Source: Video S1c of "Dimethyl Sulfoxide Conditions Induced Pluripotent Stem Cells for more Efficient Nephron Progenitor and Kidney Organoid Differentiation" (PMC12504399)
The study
The authors expose human induced pluripotent stem cells to dimethyl sulfoxide (DMSO) for 24 h before starting a stepwise kidney organoid protocol, and test what this does to the stem cells and to later differentiation.

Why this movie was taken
It follows colonies live during the DMSO exposure, here 2% v/v, for comparison with untreated and 1% wells. The cells are the LUMC-GFP+ line, which expresses GFP from an EF1 construct; green marks the cells and is not a reporter of a cell state. They grow as colonies on Geltrex. The supplement says brightfield, but the frames show green fluorescence. Single panel, wide field; images every 20 min over 24 h are stated, but this file has only 36 frames, so frame spacing is uncertain. No clock or scale bar.

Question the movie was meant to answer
What happens to the colonies' form and arrangement during exposure to DMSO?

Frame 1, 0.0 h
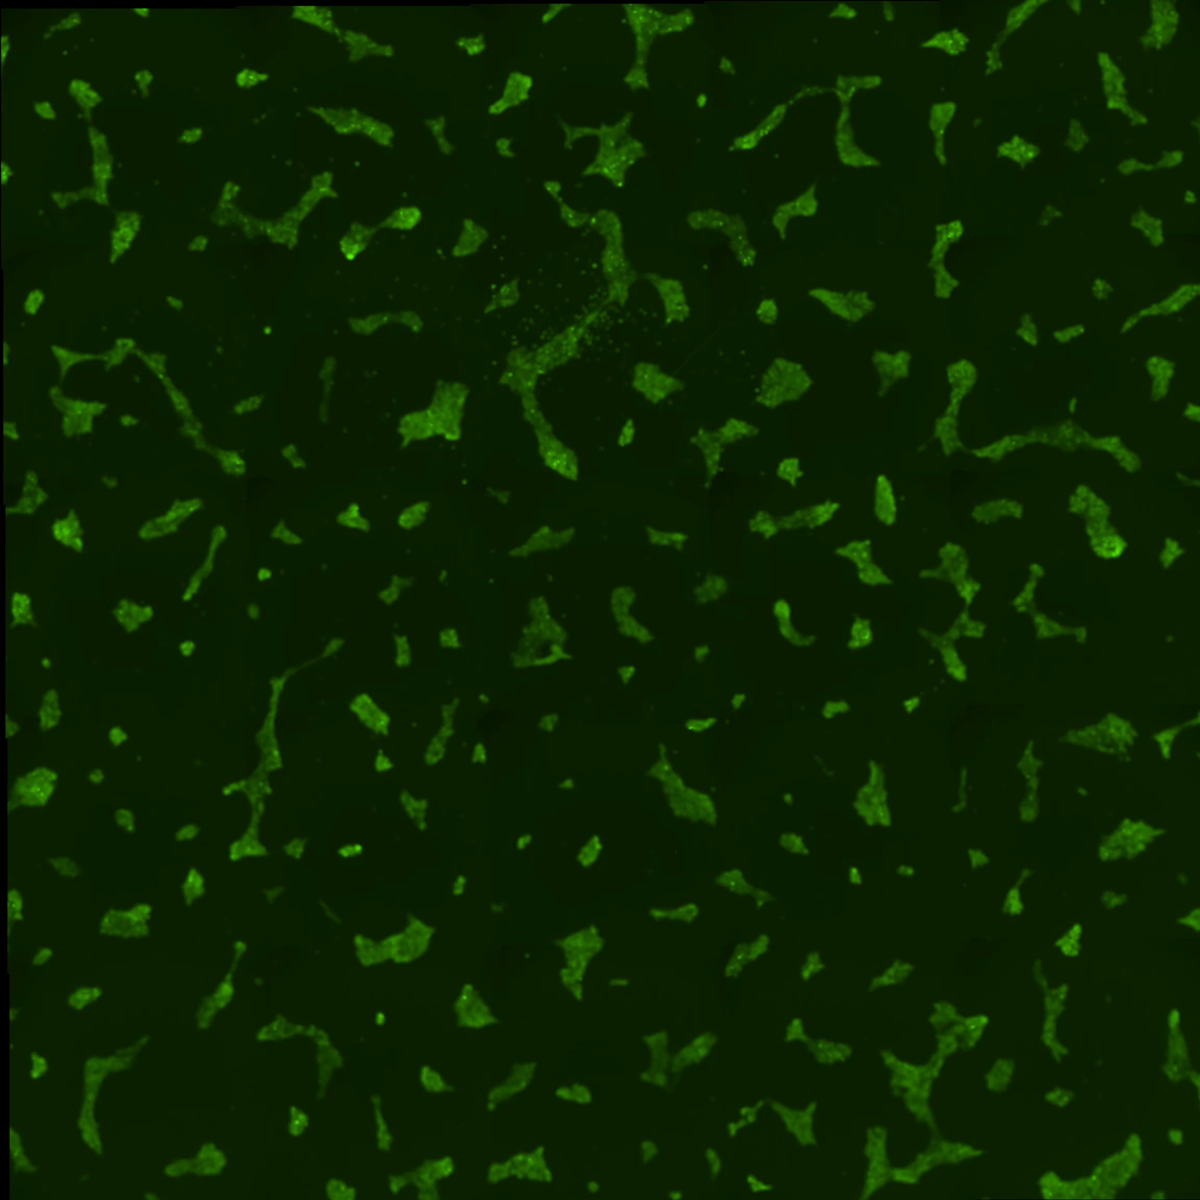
Human pluripotent stem cells live as epithelial colonies: E-cadherin junctions bind each cell to its neighbours, integrins anchor the sheet to Geltrex, and actomyosin tension along the rim tends to round the outline. Colony shape therefore reflects a balance between cohesion, spreading, migration and division. DMSO at 2% could tip that balance. In other work, DMSO before differentiation enriches human pluripotent cells in G1, although cell number and Ki67 hardly change (PMC6291069); effects on adhesion or the cytoskeleton are possible here but are my guess. The movie asks how the colonies reorganise during this exposure (the 2% assignment is likely, not certain). GFP is driven constitutively, so it shows where cells are, not whether they remain pluripotent.

At the start, the cells have attached and cohered into many separate islands, with wide bare matrix between them. Small compact clusters sit beside long, branched or dumbbell-shaped colonies whose lobes are joined by thin cellular bridges. These irregular, often concave outlines suggest young colonies, probably formed as neighbouring clumps met and linked, that have not yet been rounded by tension or filled in by growth. Fine bright specks scattered around one long colony in the upper centre are probably loose cells or debris. Most cells are within colonies, leaving ample room to spread, and any DMSO effect cannot be judged from this frame alone.

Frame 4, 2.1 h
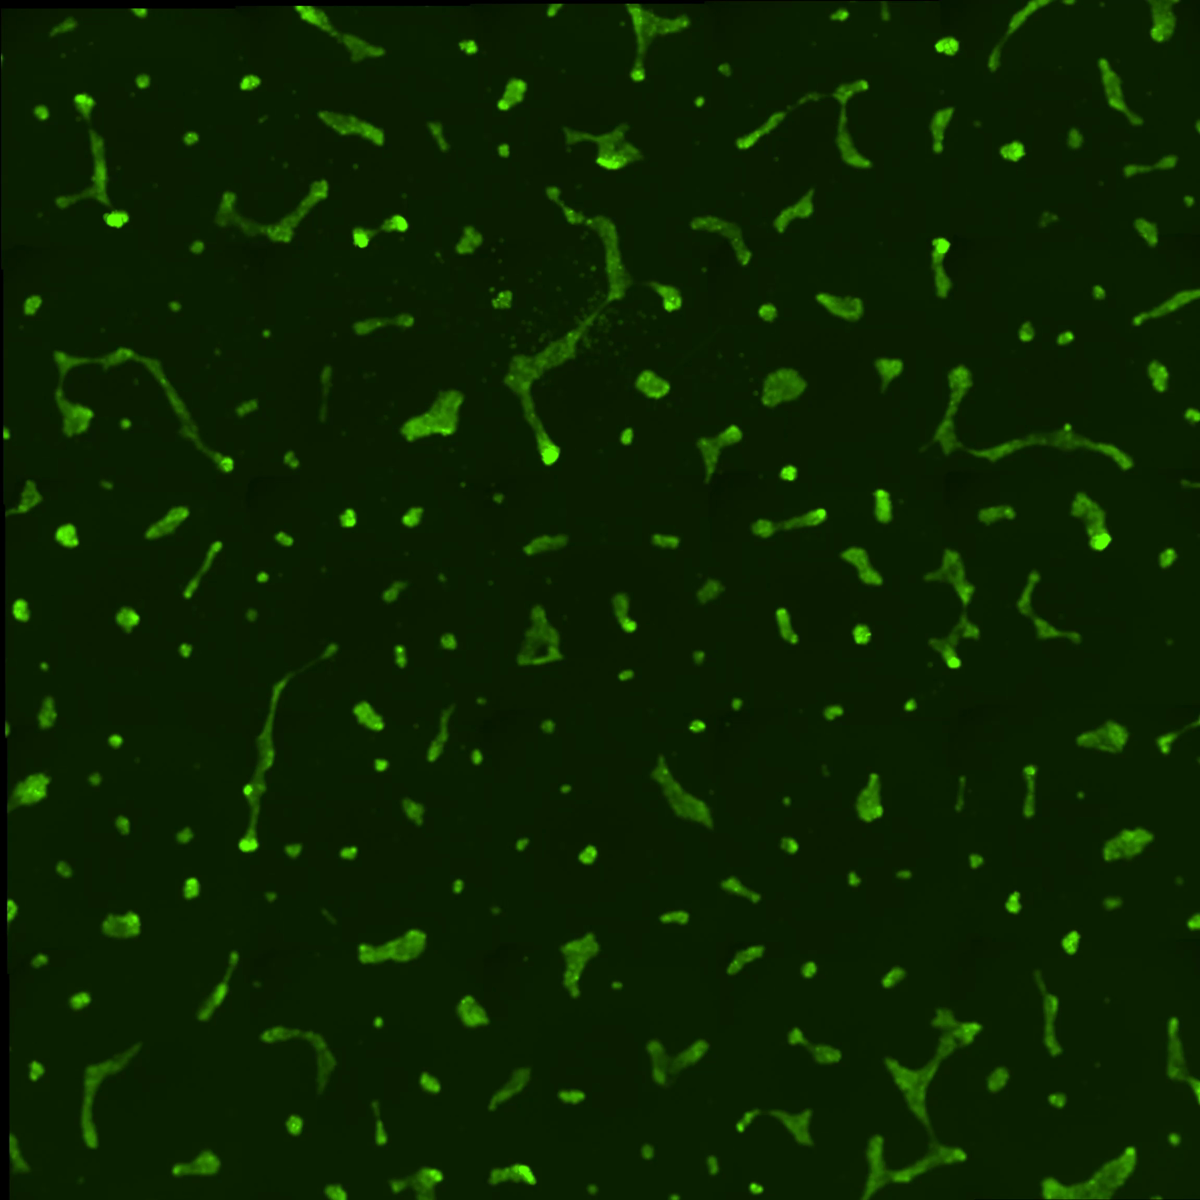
The colonies are contracting rather than spreading into the bare matrix. Small islands pull in their jagged corners and become compact, rounded clusters, while long colonies narrow and draw in their free ends, gathering cells into dense knobs. GFP brightens most where the footprint shrinks, yet the field's total GFP hardly changes, so the cells are probably heaping into a taller mass that gives more signal per area rather than making more GFP. The colonies' combined footprint falls by about 14% within 1.4 h, too fast to need growth or division, and is still shrinking at 2.1 h.

Cohesion and cortical tension now outweigh matrix adhesion. Free ends yield first, probably because little holds them from outside, whereas many bridges stay intact under the pull of both lobes, showing that cell-cell junctions hold. DMSO may weaken integrin attachment or shift actomyosin activity. Handling or a medium change alone is a weaker explanation: in the companion film taken as untreated, the footprint dips only about 5% and the colonies do not brighten, while the presumed 1% well contracts less strongly than this one. Those assignments rest on file order, with one well each.

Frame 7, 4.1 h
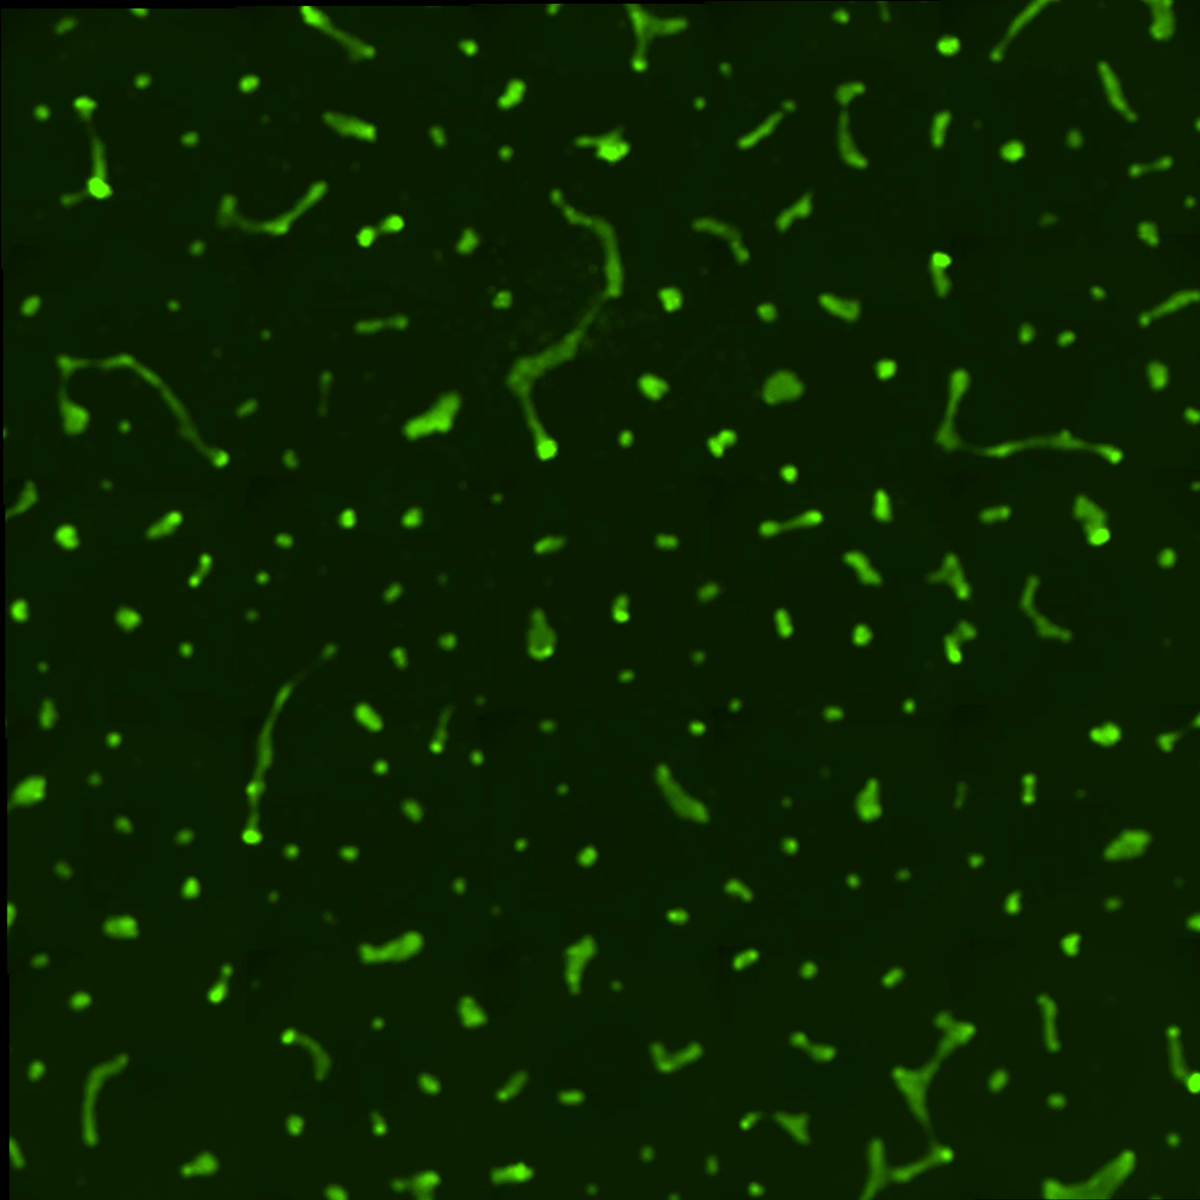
The colonies are still contracting, and some now break apart. Short rods shrink into dumbbells, a triangular colony closes its central gap, and several tapered islands collapse into compact clusters. The combined footprint is now about a fifth smaller than at the start, and colony GFP per area about 1.7 times higher.

The thinnest bridges are now failing. By 2.7 h the long upper-centre colony loses its side lobe, which rounds up alone, and the arched colony at upper right lets go of its left limb, whose beaded thread is drawn back into the limb. A branched colony on the right splits in two between 3.4 and 4.1 h. This qualifies my claim that junctions hold: tension between lobes probably thins a bridge until its cell-cell contacts part or its cells let go of the matrix and are reeled in. Thicker bridges survive, and the longest colonies keep their overall course, so adhesion along their length probably still resists collapse.

The pattern resembles the active dewetting described in other epithelial sheets, where contractility overcomes adhesion (PMC8514103). Softer focus at 4.1 h exaggerates the smooth outlines and hides the loose specks, so neither indicates clearance or firmer junctions.

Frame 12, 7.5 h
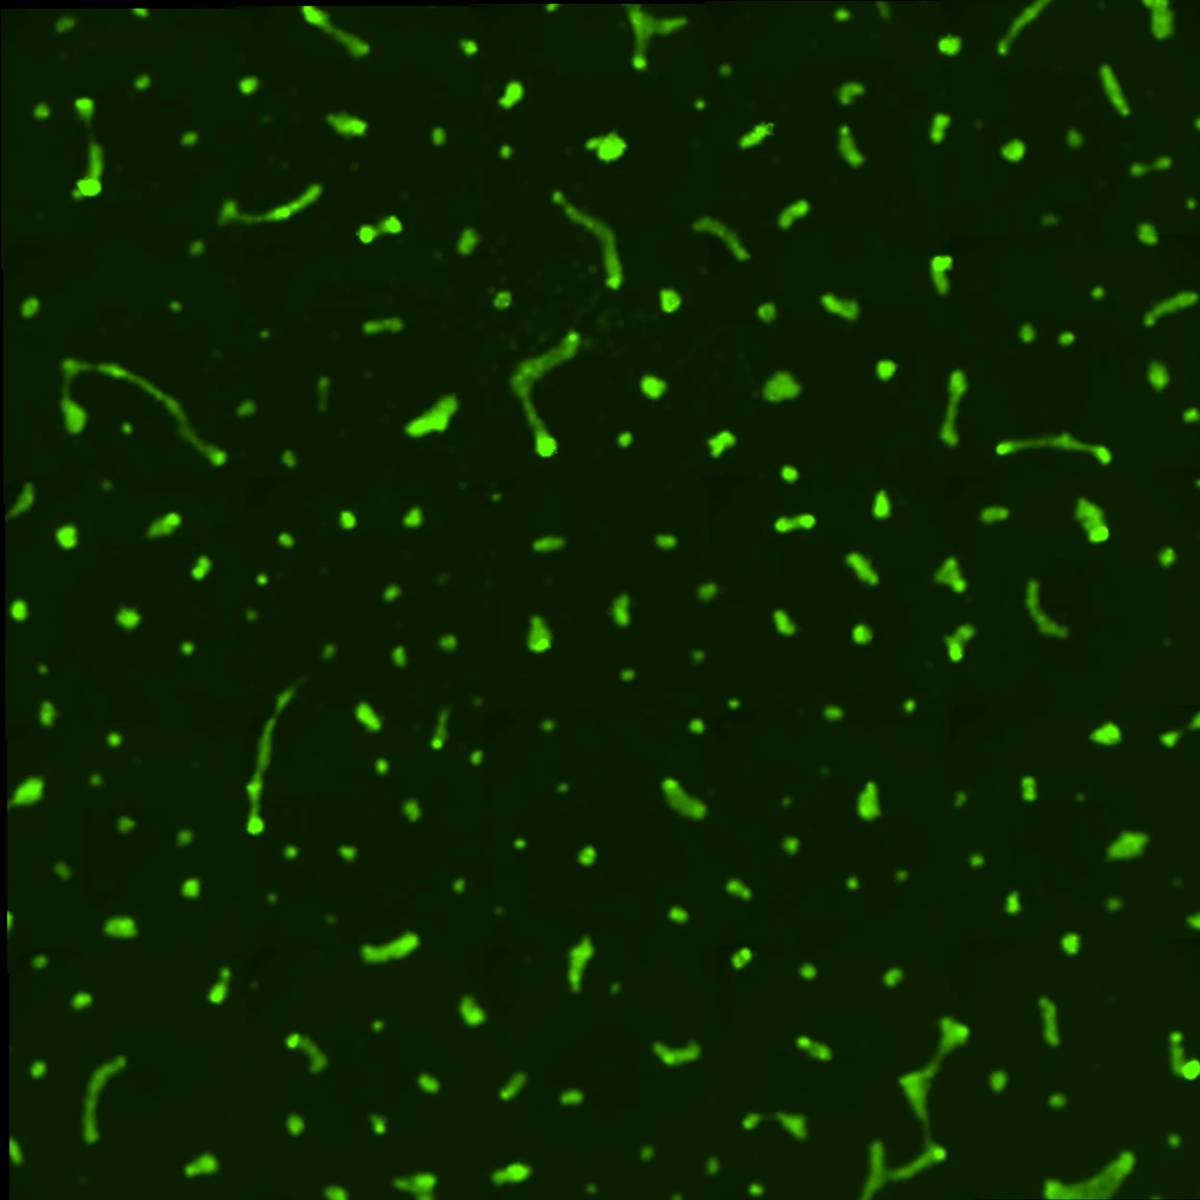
Tension within the colonies is now breaking even the longest ones, so I was too quick to think adhesion would spare them. The upper-centre colony parts at its thin middle by 5.5 h, and the L-shaped colony on the right separates beside its corner between 6.2 and 6.9 h. The C-shaped colony at upper right loses its upper lobe by 7.5 h. Fresh ends draw back and brighten into knobs, as expected if released cells are reeled into a thicker mass.

The fragments keep their bends instead of collapsing into balls, so matrix adhesion probably still pins them along their length. Rupture then falls where few cells carry the load, although one slender bridge at lower right still holds. Elsewhere small dumbbells and side arms fold into clusters, while islands already compact hardly change and none visibly re-spreads. Contraction has therefore become slower and more local. Sharper focus at 7.5 h, rather than new cell behaviour, probably explains the grainier texture.

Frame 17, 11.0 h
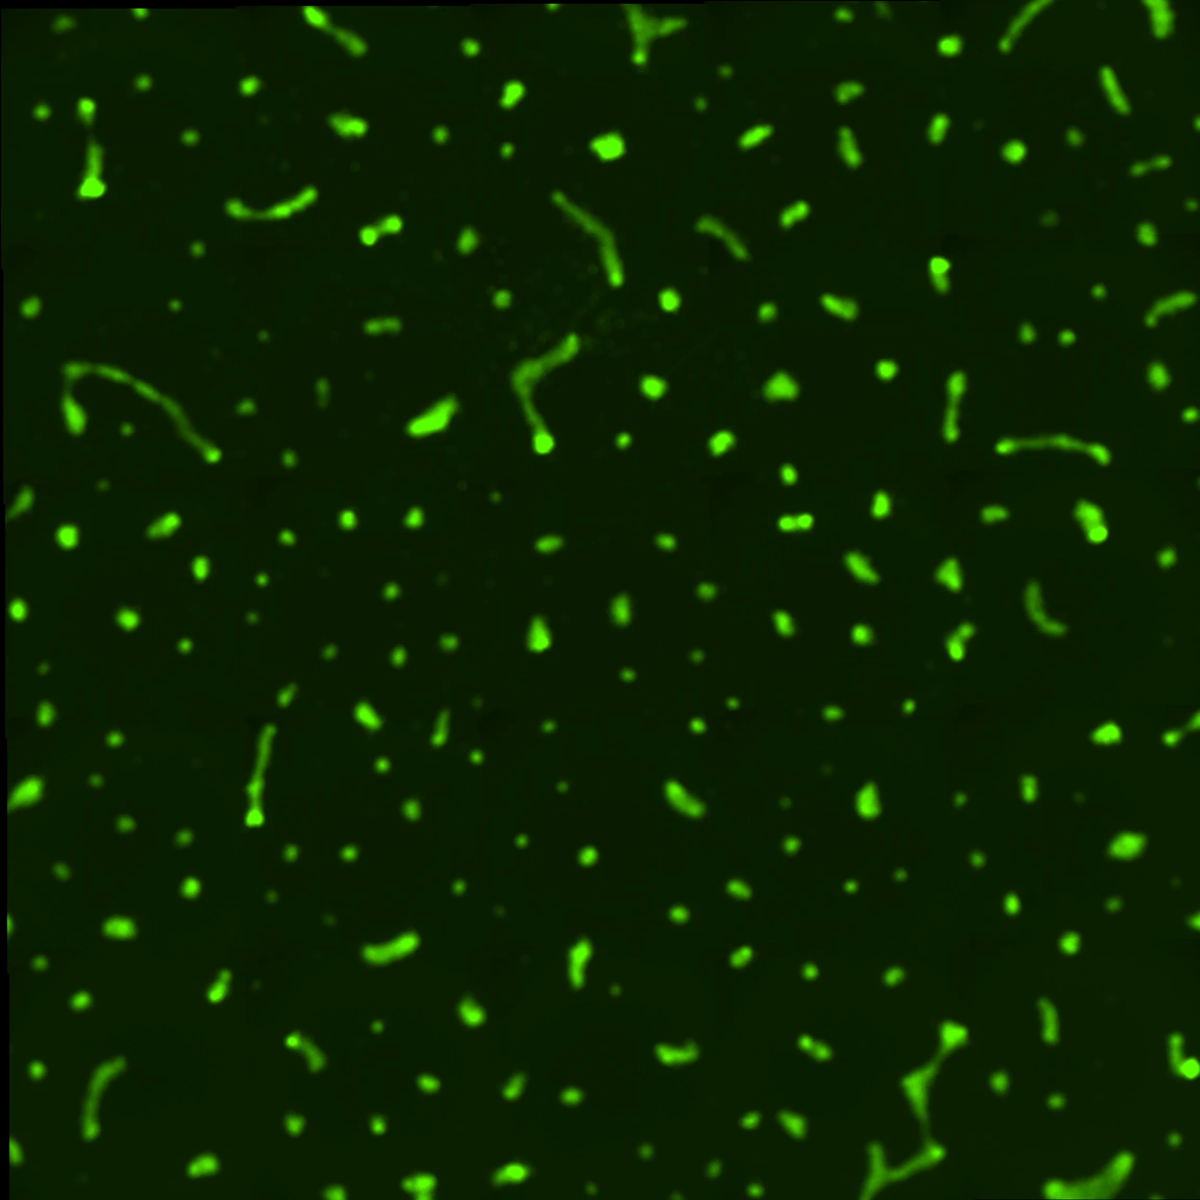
Contraction is approaching a mechanical balance: most colonies now hold their shape, and tension resolves only the weakest links. The slender colony at lower left, already thin near its upper end, parts there between about 7.5 and 8.2 h; its small tip gathers into a separate cluster while the longer piece stays a rod. The thread joining two clumps near the lower centre also fails early in the interval, leaving both as islands. The slender lower-right bridge still holds, so thinness alone does not decide when a link breaks; local adhesion probably matters too.

Thicker, shorter links resolve the opposite way. One small dumbbell draws its lobes together, and several two-lobed or jagged clusters merge into smoother ones, as expected when cohesive cells minimise their free surface. Softer focus exaggerates this smoothing.

The long arched colony keeps its course, supporting continued pinning to the matrix. No colony visibly expands, but heaping could hide division, so this does not show cell-cycle arrest.

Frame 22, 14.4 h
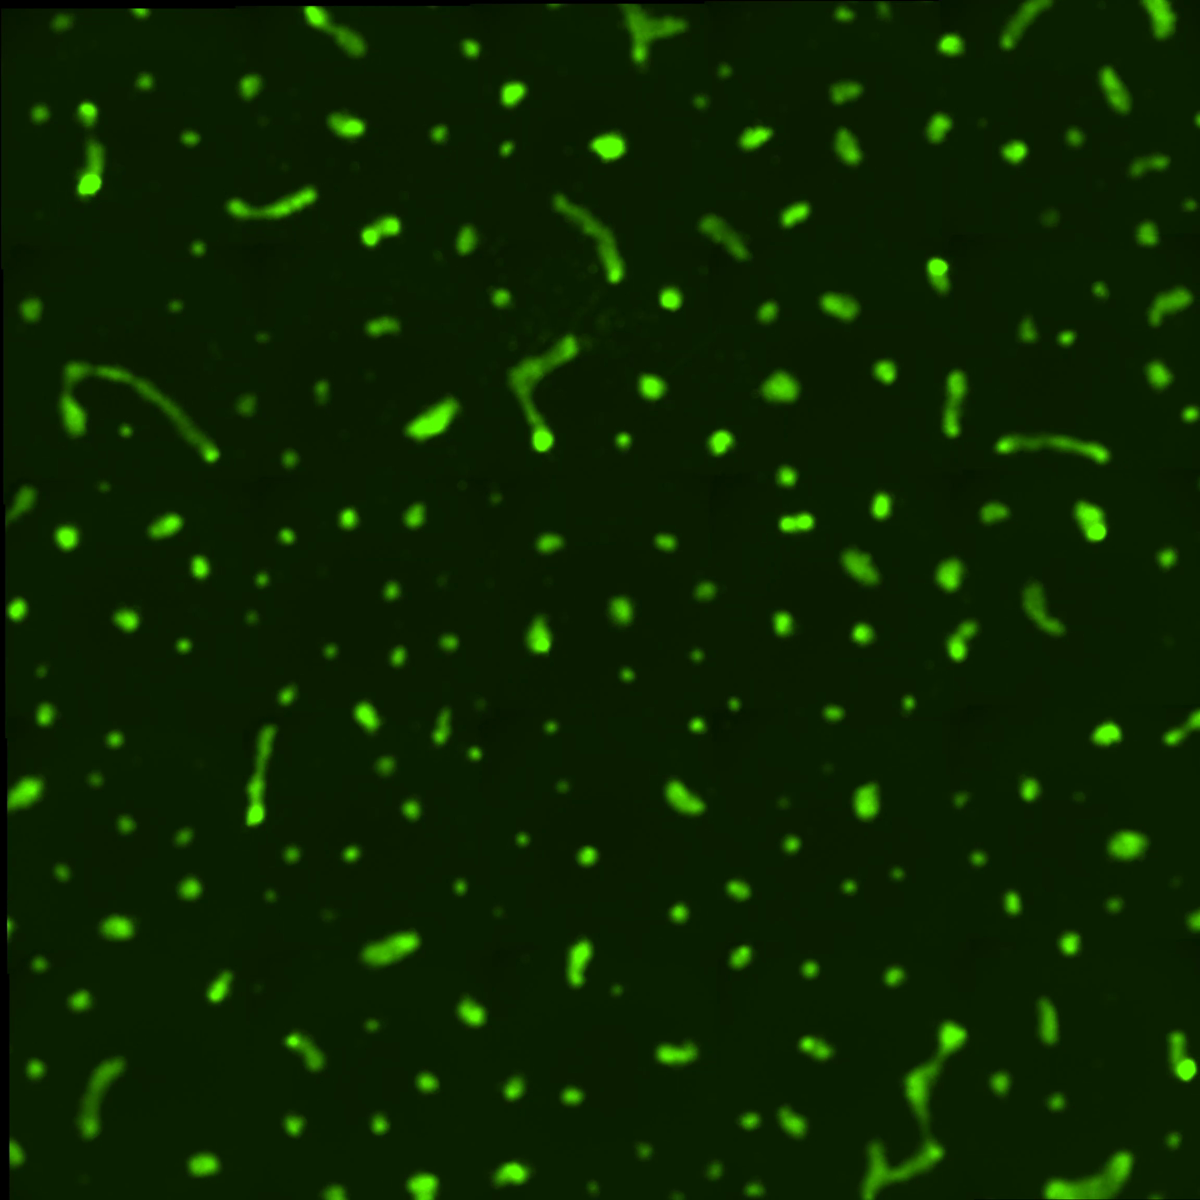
The colonies are now close to mechanical balance, and a few may be starting to relax outward. Several short rods in the upper right and right-centre become broader, and a few small clusters grow wider and dimmer, including one just beyond the long arched colony. Wider and dimmer together suggest that heaped cells are settling back onto the matrix, the reverse of the early contraction; growth alone should not dim them. Slight defocus may contribute, but many compact neighbours keep their size and brightness, so the change looks colony-specific. Adhesion may be recovering locally, but these changes are small.

No link breaks now. At upper left, a faint neck still joins a small knob to its rod; the neck shortens as the two draw closer, and its GFP stays weak but does not fall, so the junctions there are holding. Elsewhere a triangular cluster rounds up, as cohesion would predict. The slender lower-right bridge and the long arch persist, so surviving links are probably well anchored. Viability and cell-cycle state remain unreadable from GFP.

